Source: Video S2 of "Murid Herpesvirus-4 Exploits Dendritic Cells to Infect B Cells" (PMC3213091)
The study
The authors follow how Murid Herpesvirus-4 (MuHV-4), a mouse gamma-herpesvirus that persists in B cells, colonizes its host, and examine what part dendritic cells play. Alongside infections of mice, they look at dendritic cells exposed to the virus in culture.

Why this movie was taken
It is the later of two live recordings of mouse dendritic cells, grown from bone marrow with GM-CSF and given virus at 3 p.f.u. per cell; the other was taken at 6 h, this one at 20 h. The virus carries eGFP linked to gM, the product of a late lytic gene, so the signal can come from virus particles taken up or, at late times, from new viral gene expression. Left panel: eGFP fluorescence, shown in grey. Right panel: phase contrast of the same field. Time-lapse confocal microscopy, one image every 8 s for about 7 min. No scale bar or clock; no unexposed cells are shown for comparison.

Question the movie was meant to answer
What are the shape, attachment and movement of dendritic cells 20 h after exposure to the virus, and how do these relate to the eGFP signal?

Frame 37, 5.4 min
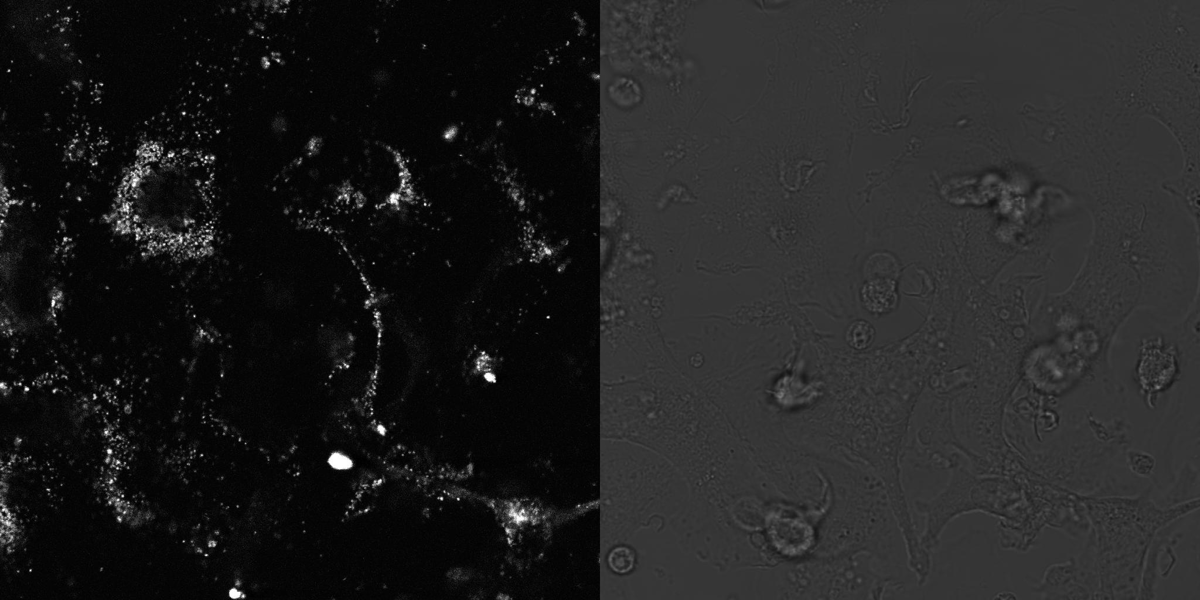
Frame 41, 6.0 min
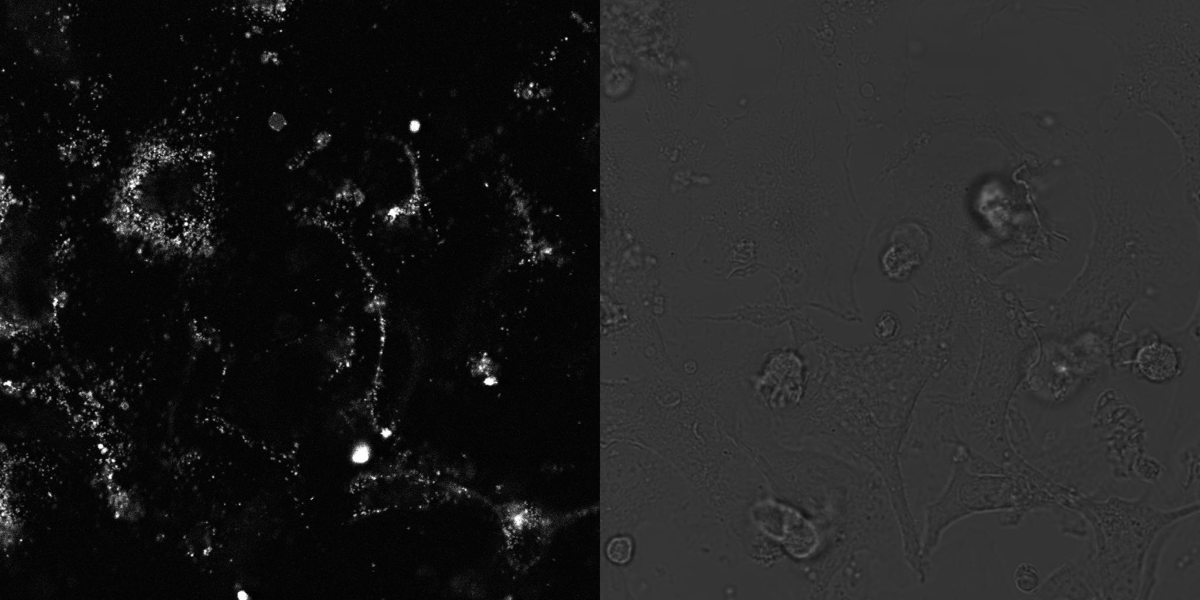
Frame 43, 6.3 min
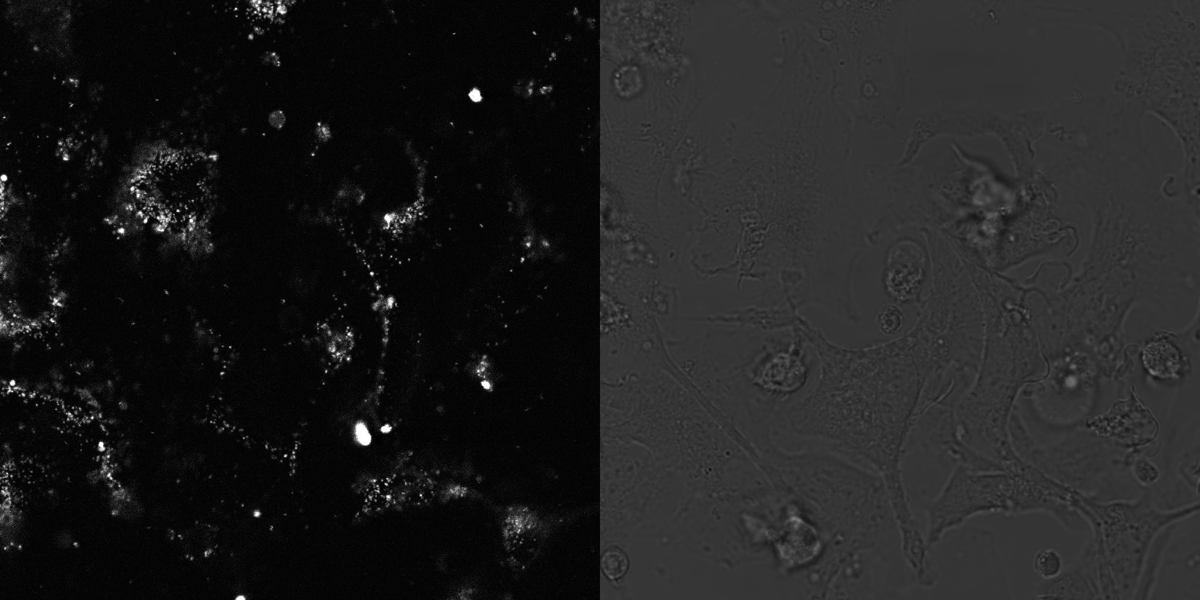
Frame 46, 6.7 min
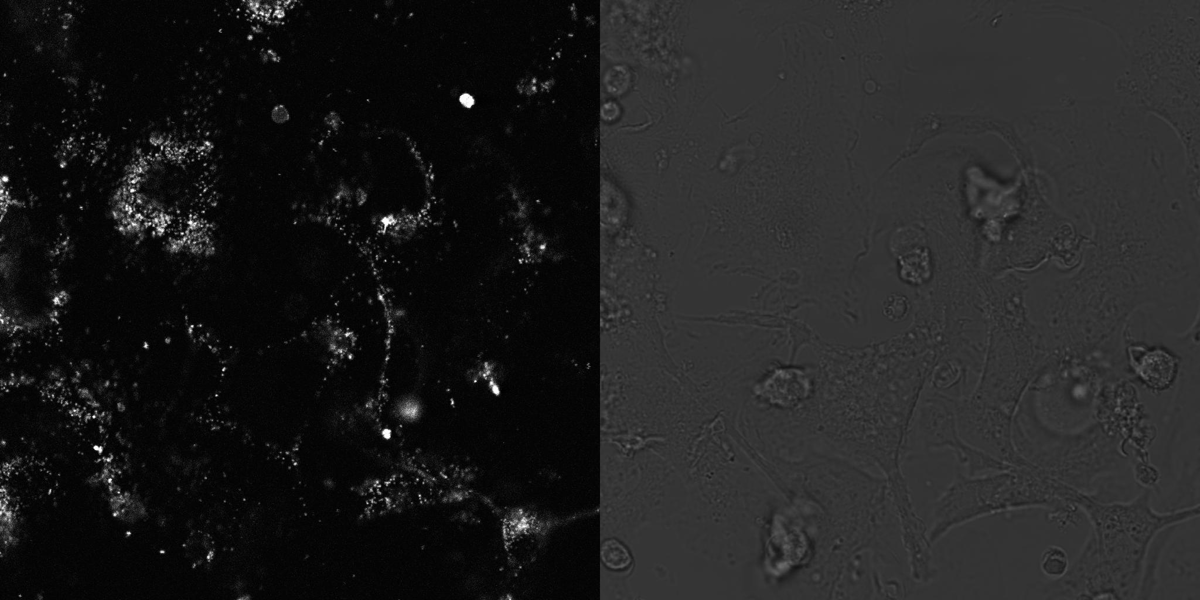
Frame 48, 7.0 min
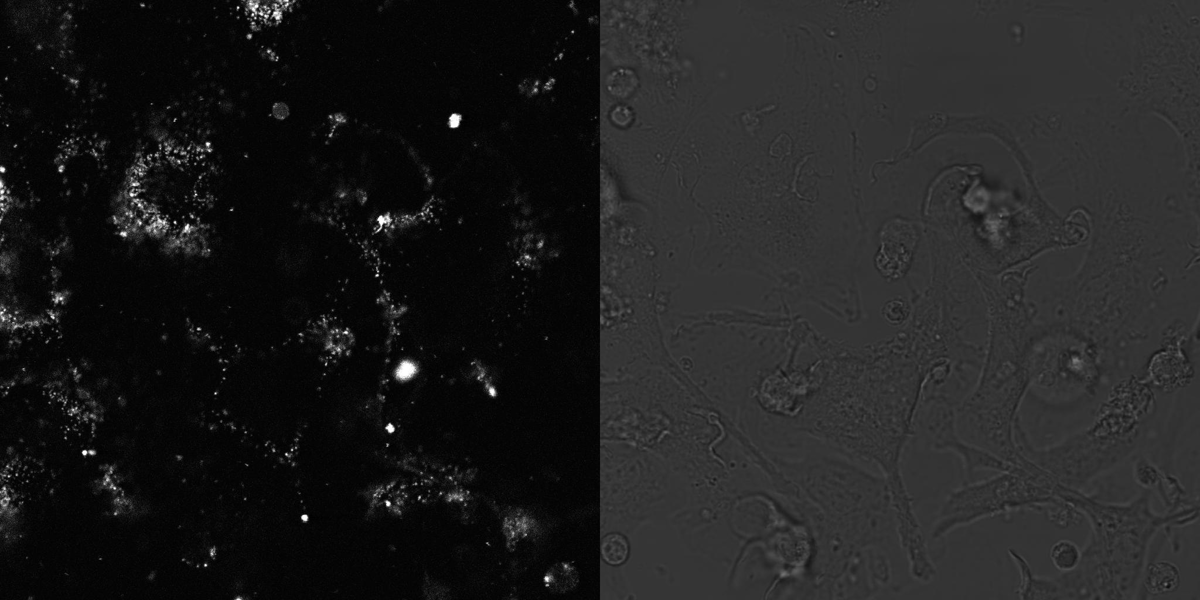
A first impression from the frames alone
A quiet round cell ruptures within about one frame, blebs, and becomes a swollen ghost around one compact body. Frames: the cell is circular and refractile through 5.1 min. It is lobed without its dark rim by 5.2 to 5.4 min, and by 6.3 min it is a pale, wider disc around a bright compact body. Its neighbour keeps full contrast, so defocus is unlikely. Established knowledge: loss of refractility with swelling and a retained condensed nucleus fits lytic death more than apoptotic shrinkage. Inference: it may be pyroptosis, necroptosis or plain necrosis. It was also the only loose cell that never ruffled beforehand, so inertness may have been an early sign of commitment.

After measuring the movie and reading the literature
A round loose cell suddenly bursts
About five minutes into the movie one round, loosely attached cell with no visible virus signal of its own loses its sharp outline between two frames, spills lobes of its contents and leaves a pale, wider remnant, which looks like ordinary lytic cell death of unknown type and cause.

One cell, in one of two movies, bursts. What cannot be tested comes first: there is no viability dye, no z-stack and no unexposed movie, so permeability is inferred and any role of the virus is untested.

What is seen is clear. A round, dark-rimmed cell lies loosely on a flat adherent layer for 35 frames. Between frames 35 and 36 most of the rim goes: the disc-and-rim score falls from 20.9 to 9.5 and stays low. Granular lobes come out at the upper right, spread and fade, and by frames 43-48 a pale disc remains with bright bodies to one side. The remnant is wider than the cell, by 1.2 to 1.8-fold depending on the centre chosen. The outline does not come back in the 13 frames left.

It is not a recording fault: global intensity and frame differences do not jump and the layer's texture holds. Other loose cells blur and recover, so blur alone would prove nothing; the one-frame step, scattered granules and lack of recovery point to lysis.

The interpretation is only partly supported. Lysis fits. A condensed nucleus is not shown: the body is about 10 px across, there are two at first, and bright bodies sit in the intact cell. The route is open. Pyroptotic macrophages swell before lysing (PMC5682879); this cell's radius was 24.5 px early and 24.1 px just before the event. All lytic routes share rupture (PMC6994697). Pressing folds of a neighbour and repeated laser scanning leave a mechanical or light-induced cause open. Inertness as a sign of commitment fails as a claim: a second quiet cell in the same field survived and later put out flaps, and a round, quiet cell in Video S1 did not rupture.

A link to virus is weak. The bright eGFP cluster beside the cell does not follow its vertical drift (correlation -0.16), although the horizontal correlation is 0.54, and no signal is released. The paper describes non-adherent eGFP-negative cells as mature and poorly infected; latent infection is not excluded.

Viewing all 50 frames of Video S1 showed no comparable event. In the text read and in Figure 7 the paper does not mention one. The nearest paper opened, PMC2002512, from similar cultures, reports that reactivation kills most dendritic cells over a few days. What is left as new is a single filmed example of a cell without visible gM-eGFP lysing, which is ordinary until such events are counted with a membrane dye in exposed and unexposed cultures.

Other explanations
A) Rolling, flattening or leaving the focal plane without death (about 7%). For: other loose cells blur or look lobed and then recover (Video S1, frames 44-50), and round-cell contrast drifts with height in both movies. Against: here a one-frame change, dispersed granules, pale shell, no recovery.
Routes if it is lysis (judgements, not measurements; they overlap):
B) Secondary necrosis after apoptosis (about 30%). For: already round and smooth for 5 min; late rupture of a rounded post-apoptotic cell is described. Against: no blebbing or fragmentation before frame 36; no caspase readout.
C) Pyroptosis or necroptosis (about 20%). For: in macrophages movement stops and swelling starts before lysis (PMC5682879). Against: no swelling before rupture, radius 24.5 to 24.1 px.
D) Mechanical, accidental or light-induced lysis (about 40%). For: folds of the adherent cell press on its upper-left edge at frames 28-34 and lie at its lower-left edge at frame 36; the field is scanned repeatedly. Against: similar strands at frames 10 and 20 did no harm; no other lysis was noticed in this field.
E) Lytic viral replication in this cell (about 10%). For: reactivation kills most DCs in such cultures over a few days (PMC2002512). Against: no gM-eGFP moving with the cell and none released.
F) Splice, decode or global focus fault (<1%).

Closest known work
Nearest: PMC2002512 (passages opened). MHV-68 is the same virus; gM-eGFP virus, bone-marrow DCs and 3 p.f.u. per cell match. Same: reactivation killed most DCs in infected cultures over a few days; mature uninfected DCs stay non-adherent. Differs: no single-cell rupture in the passages read, and the LPS-killed cells there are gM-eGFP-high whereas this cell shows no such signal. Left as new: only one filmed example of a cell without visible gM-eGFP lysing.
PMC5682879 (passages opened): time-lapse of single mouse macrophages in pyroptosis; movement stops and swelling begins before lysis. Same: immobile cell that lyses. Differs: known trigger, dyes, mutants, and swelling beforehand, which is absent here.
PMC6994697 (passages opened): label-free imaging of apoptosis and lytic death; swelling and rupture common to lytic routes, low dynamics before lytic rupture. Differs: epithelial lines and drugs; its lytic cells stayed adherent.
Search abstracts only, not opened: PMC9754625, PMC10307626, PMC10987646 (NINJ1 and rupture) and PMC5216131 (DFNA5 and secondary necrosis). Not testable here.

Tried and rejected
1) Inertness predicts death: against it, the lower-left cell of this movie was smooth in sampled frames 4-34, survived and later put out flaps, and the top round cell of Video S1 stayed round with little visible protrusion for the whole movie without rupturing. The right and centre round cells of Video S1 do make short protrusions, so they are not counted as inert. With 1 inert cell dying of 3, nothing can be concluded.
2) Swelling before rupture: none.
3) GFP release at rupture: none; the nearby cluster stays at one place, though the x correlation of 0.54 is unexplained.
4) Compact body carries GFP: signal there is 6-9 in most frames 36-46, with 15 at frame 42; 53 and 32 at frames 47-48 where it overlaps the cluster. Not supported.
5) Neighbours respond to the corpse: change in a 50-95 px annulus rises from about 1.9-2.2 (frames 30-36) to 2.8-3.5 (after frame 38) while the rest stays near 2, and a ruffling patch grows from 1,446 px (frame 38) to about 4,000 px (frames 43-46) and touches the ghost. Not claimed: the annulus includes the spreading ghost, it reached 3.3 at frame 12 with no death, the patch reached 2,988 px at frame 32, and no engulfment is seen.
6) Ring fit after frame 45: captured by debris.

